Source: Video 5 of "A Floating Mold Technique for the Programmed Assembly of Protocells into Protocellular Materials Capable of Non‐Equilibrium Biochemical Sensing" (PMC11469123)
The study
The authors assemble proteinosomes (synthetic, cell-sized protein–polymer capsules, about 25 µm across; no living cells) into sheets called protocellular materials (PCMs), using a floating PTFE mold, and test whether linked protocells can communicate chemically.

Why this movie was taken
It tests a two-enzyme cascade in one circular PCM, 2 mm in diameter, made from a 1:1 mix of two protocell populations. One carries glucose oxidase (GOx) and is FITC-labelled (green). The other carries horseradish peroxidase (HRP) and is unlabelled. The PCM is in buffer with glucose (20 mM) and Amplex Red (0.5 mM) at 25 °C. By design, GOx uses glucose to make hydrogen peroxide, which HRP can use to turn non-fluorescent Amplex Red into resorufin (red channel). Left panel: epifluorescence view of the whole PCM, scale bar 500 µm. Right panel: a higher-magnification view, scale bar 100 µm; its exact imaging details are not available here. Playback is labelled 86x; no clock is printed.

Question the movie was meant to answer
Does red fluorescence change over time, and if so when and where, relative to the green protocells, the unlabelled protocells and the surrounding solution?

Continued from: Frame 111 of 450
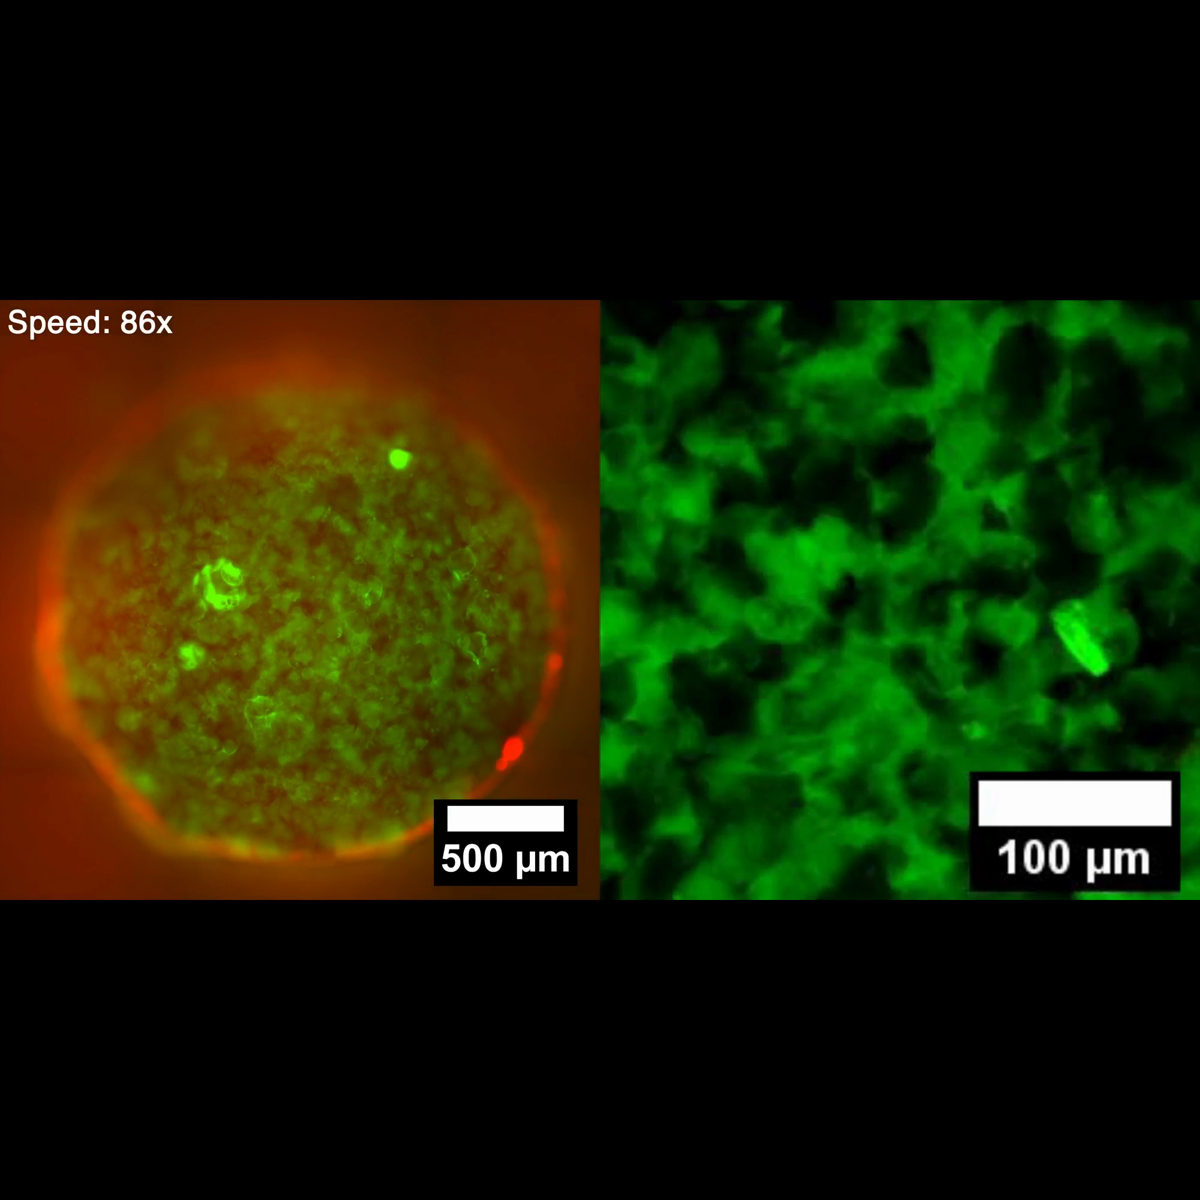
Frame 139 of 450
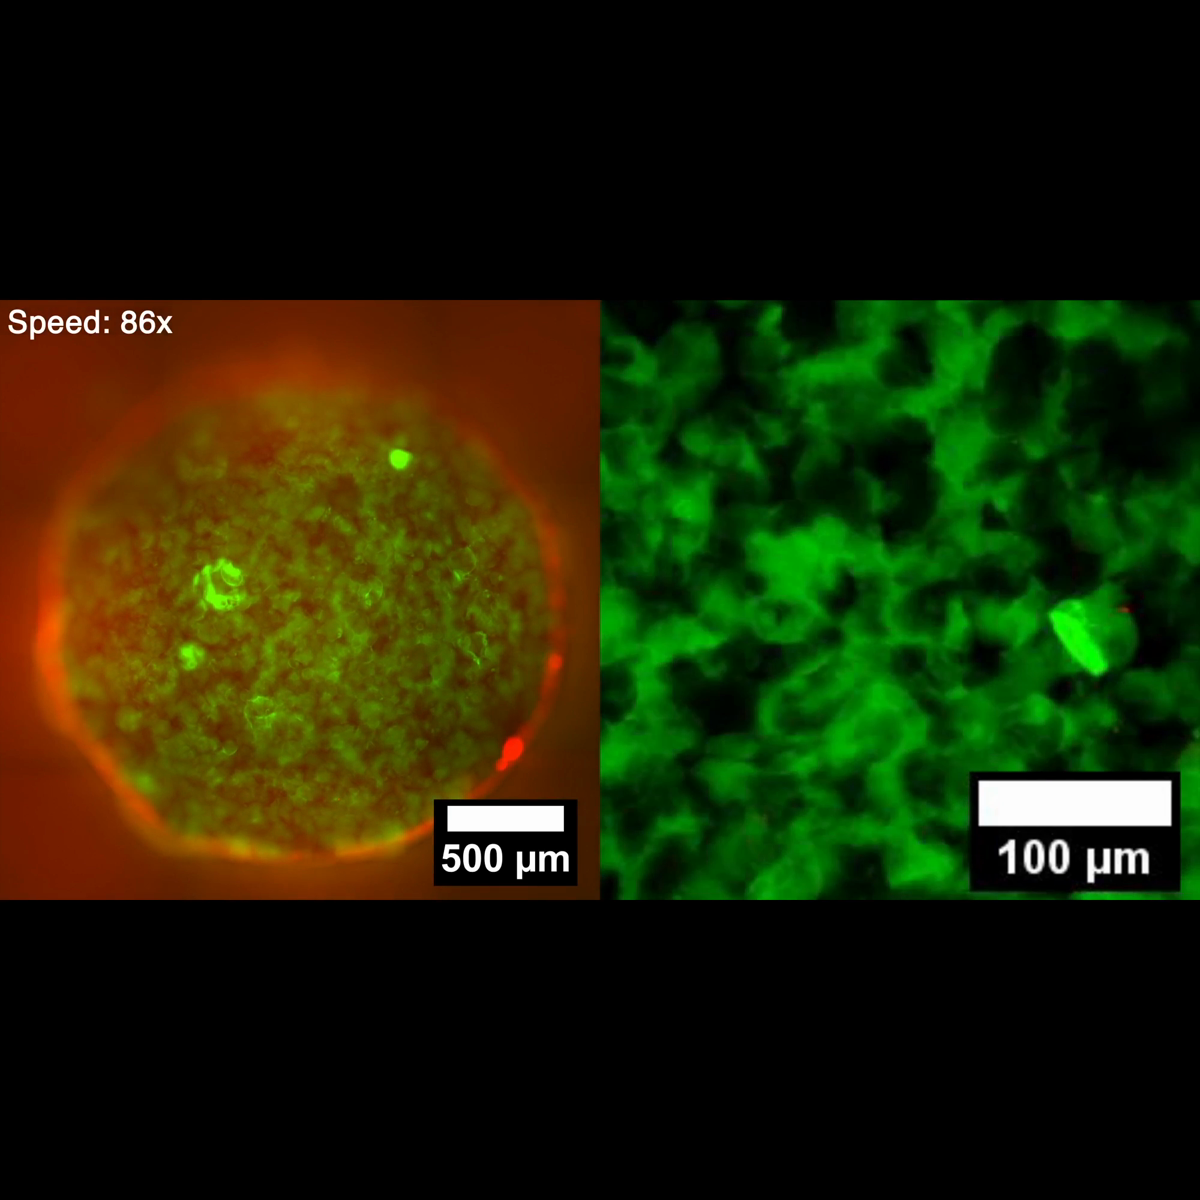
The disc continues its general resorufin gain in interior, rim and solution, and the magnified region now gives its first local hint of output. A compact resorufin-channel speck strengthens beside the rounded outline next to the elongated GOx-labelled structure, and a much fainter patch is just emerging among GOx protocells elsewhere. The speck is far smaller than a 25 µm protocell, whereas free resorufin filling an HRP lumen should spread through it within about a second. It is therefore more likely a particle, or dye bound to a scrap of membrane or protein. The fainter patch could be weak product, but only continued growth would show that.

Focus offers a rival explanation for both: GOx protocells gradually show crisper curved edges and folds while keeping their places, so the sheet is still shifting in height, which could bring existing objects into view. Most magnified gaps remain dark, so any resorufin between these objects is still below what that view displays.

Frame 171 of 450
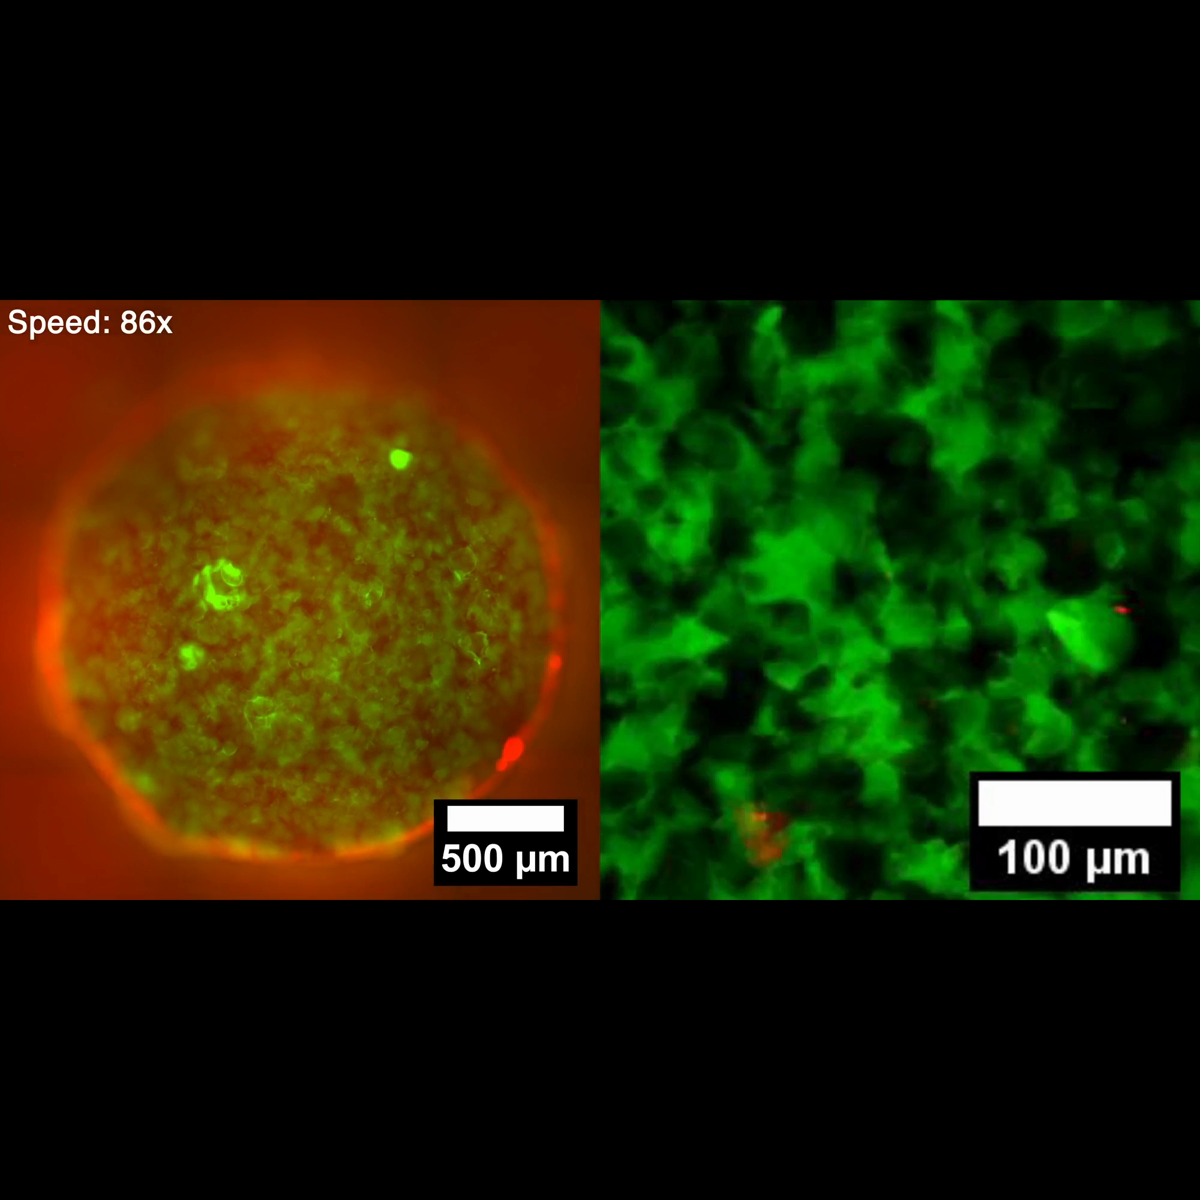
The cascade now shows its best candidate for local output: the faint patch among the GOx protocells strengthens with each recorded view and widens to roughly one protocell, about 25–30 µm across. That meets the earlier test of continued growth and fits resorufin accumulating in or on an HRP protocell beside GOx neighbours. Its grainy, uneven signal is not what free dye in an open lumen should give, so some resorufin is probably bound to protein or membrane. It also partly overlaps FITC, so protocells stacked in depth, or dye taken up by a GOx protocell, remain possible.

Focus is still a serious rival. The GOx protocells lose some curved outlines and gain sharper edges, while the elongated structure fades into its rounded neighbour, so a different depth is coming into view. A few weak specks also appear elsewhere, but most gaps stay dark. The patch is a local excess over a wider rise, because interior, rim and solution of the whole disc all keep gaining resorufin signal.

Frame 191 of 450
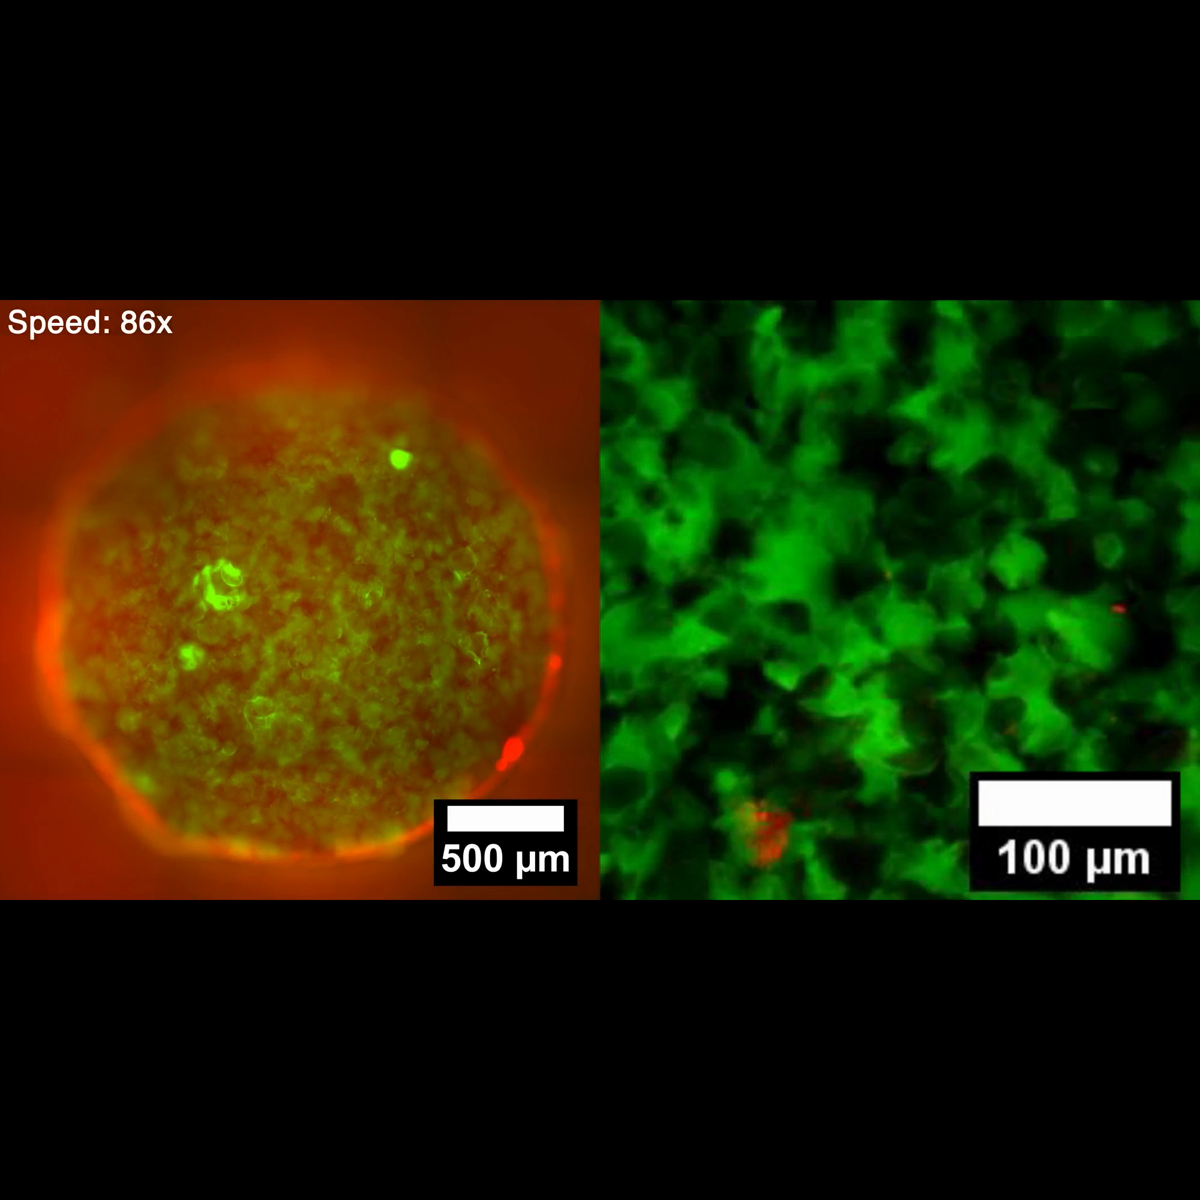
The cascade's strongest local candidate keeps building: the protocell-sized patch gains resorufin signal and stands out more from the FITC around it. This modestly favours an unlabelled HRP protocell over dye taken up by a GOx protocell, although a GOx protocell leaving focus would look similar. The patch stays grainy and compact, so some dye is probably held on protein or membrane rather than free in the lumen.

Very weak resorufin-channel traces also become clearer along GOx protocell borders and over some FITC-rich protocells, more than in the dark gaps. If they are resorufin, GOx protocells are already holding or overlying some dye; FITC bleed-through could contribute at this level. They may be the first part of a widespread signal to clear the display floor, with the patch ahead because it binds more dye.

Depth is still changing, but more slowly: the elongated structure loses its bright edge to a rounded body, and a nearby GOx protocell sharpens in place. The original speck does not grow, which supports a particle. The whole disc, its rim and the solution keep rising, which independently supports general production.

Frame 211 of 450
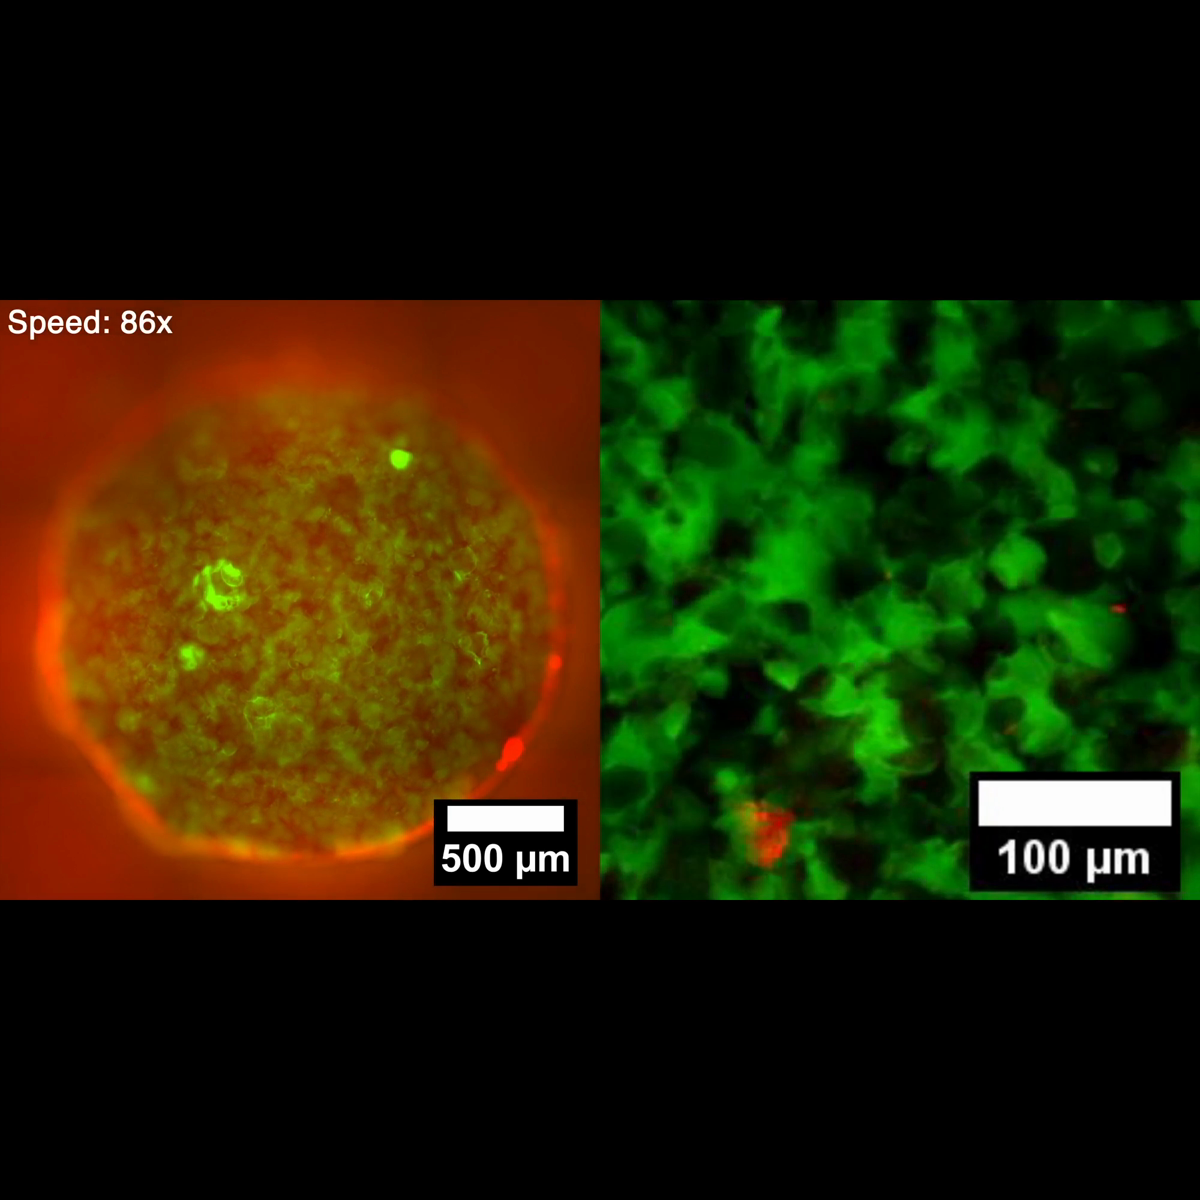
Resorufin is probably appearing at many places in the magnified region now. The weak traces strengthen over and around FITC-rich GOx protocells as well as in some gaps, and the GOx protocells lead slightly. They are scattered rather than forming a halo around the bright patch, which argues against dye simply spreading from that one source. Mobile dye made by HRP protocells and shared with GOx neighbours would fit; the signal is still so near the display floor that small differences in level, or FITC bleed-through, could decide what shows first.

The protocell-sized patch strengthens and fills in without clearly widening. Because free resorufin should escape within seconds, a signal that stays compact for minutes again points to dye held on protein or membrane, perhaps in an HRP-rich or collapsed protocell. The GOx protocells keep nearly the same focus through this interval, so the patch's gain is unlikely to be a depth effect.

The whole disc gains in parallel, in interior, rim and solution, so the magnified rise has a material-wide counterpart.

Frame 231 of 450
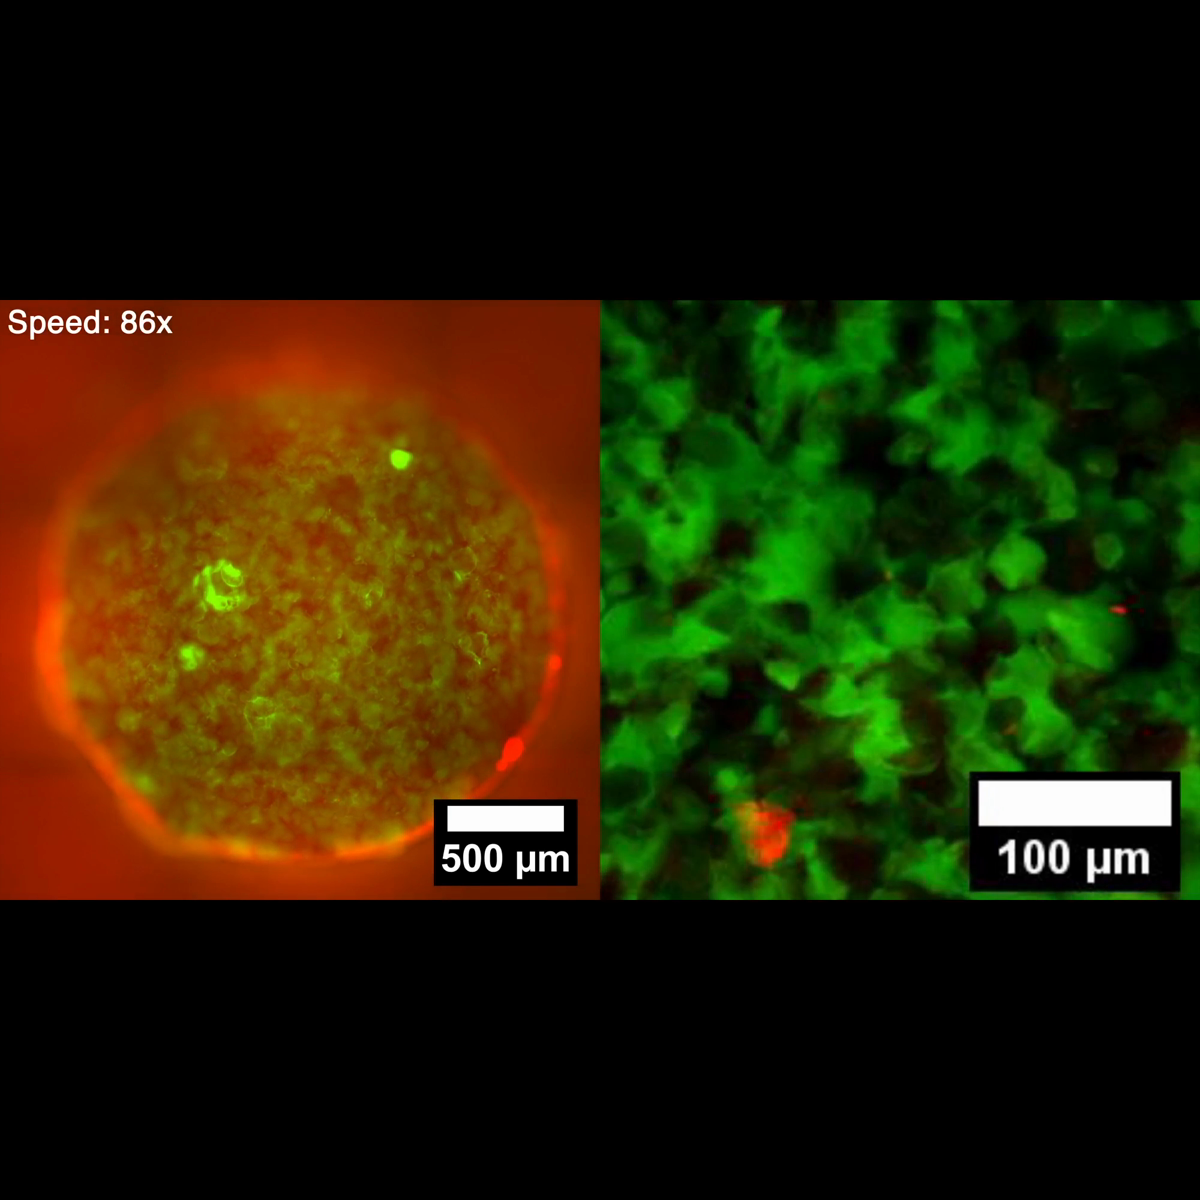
Resorufin is becoming detectable over most of the magnified region, in GOx protocells as well as gaps. Dim protocell-sized areas in several gaps catch the eye because nothing covers them, but the resorufin channel alone is at least as strong over many GOx protocells, where FITC hides it. FITC brightness and focus hold while this signal roughly doubles, so bleed-through or depth drift cannot account for the gain. It builds at scattered sites with no wave moving from the bright patch or the rim. This fits HRP protocells receiving peroxide from nearby GOx protocells and sharing mobile dye with them; dye entering from the surrounding solution would look similar. The ease with which faint areas now appear owes something to their passing the display floor, so this need not be the moment production starts.

The patch also strengthens and its grainy interior becomes more continuous, while its outline barely widens. More dye probably occupies the same binding material, although saturation begins to smooth the grain.

The whole disc's interior, rim and solution continue their steady gain.

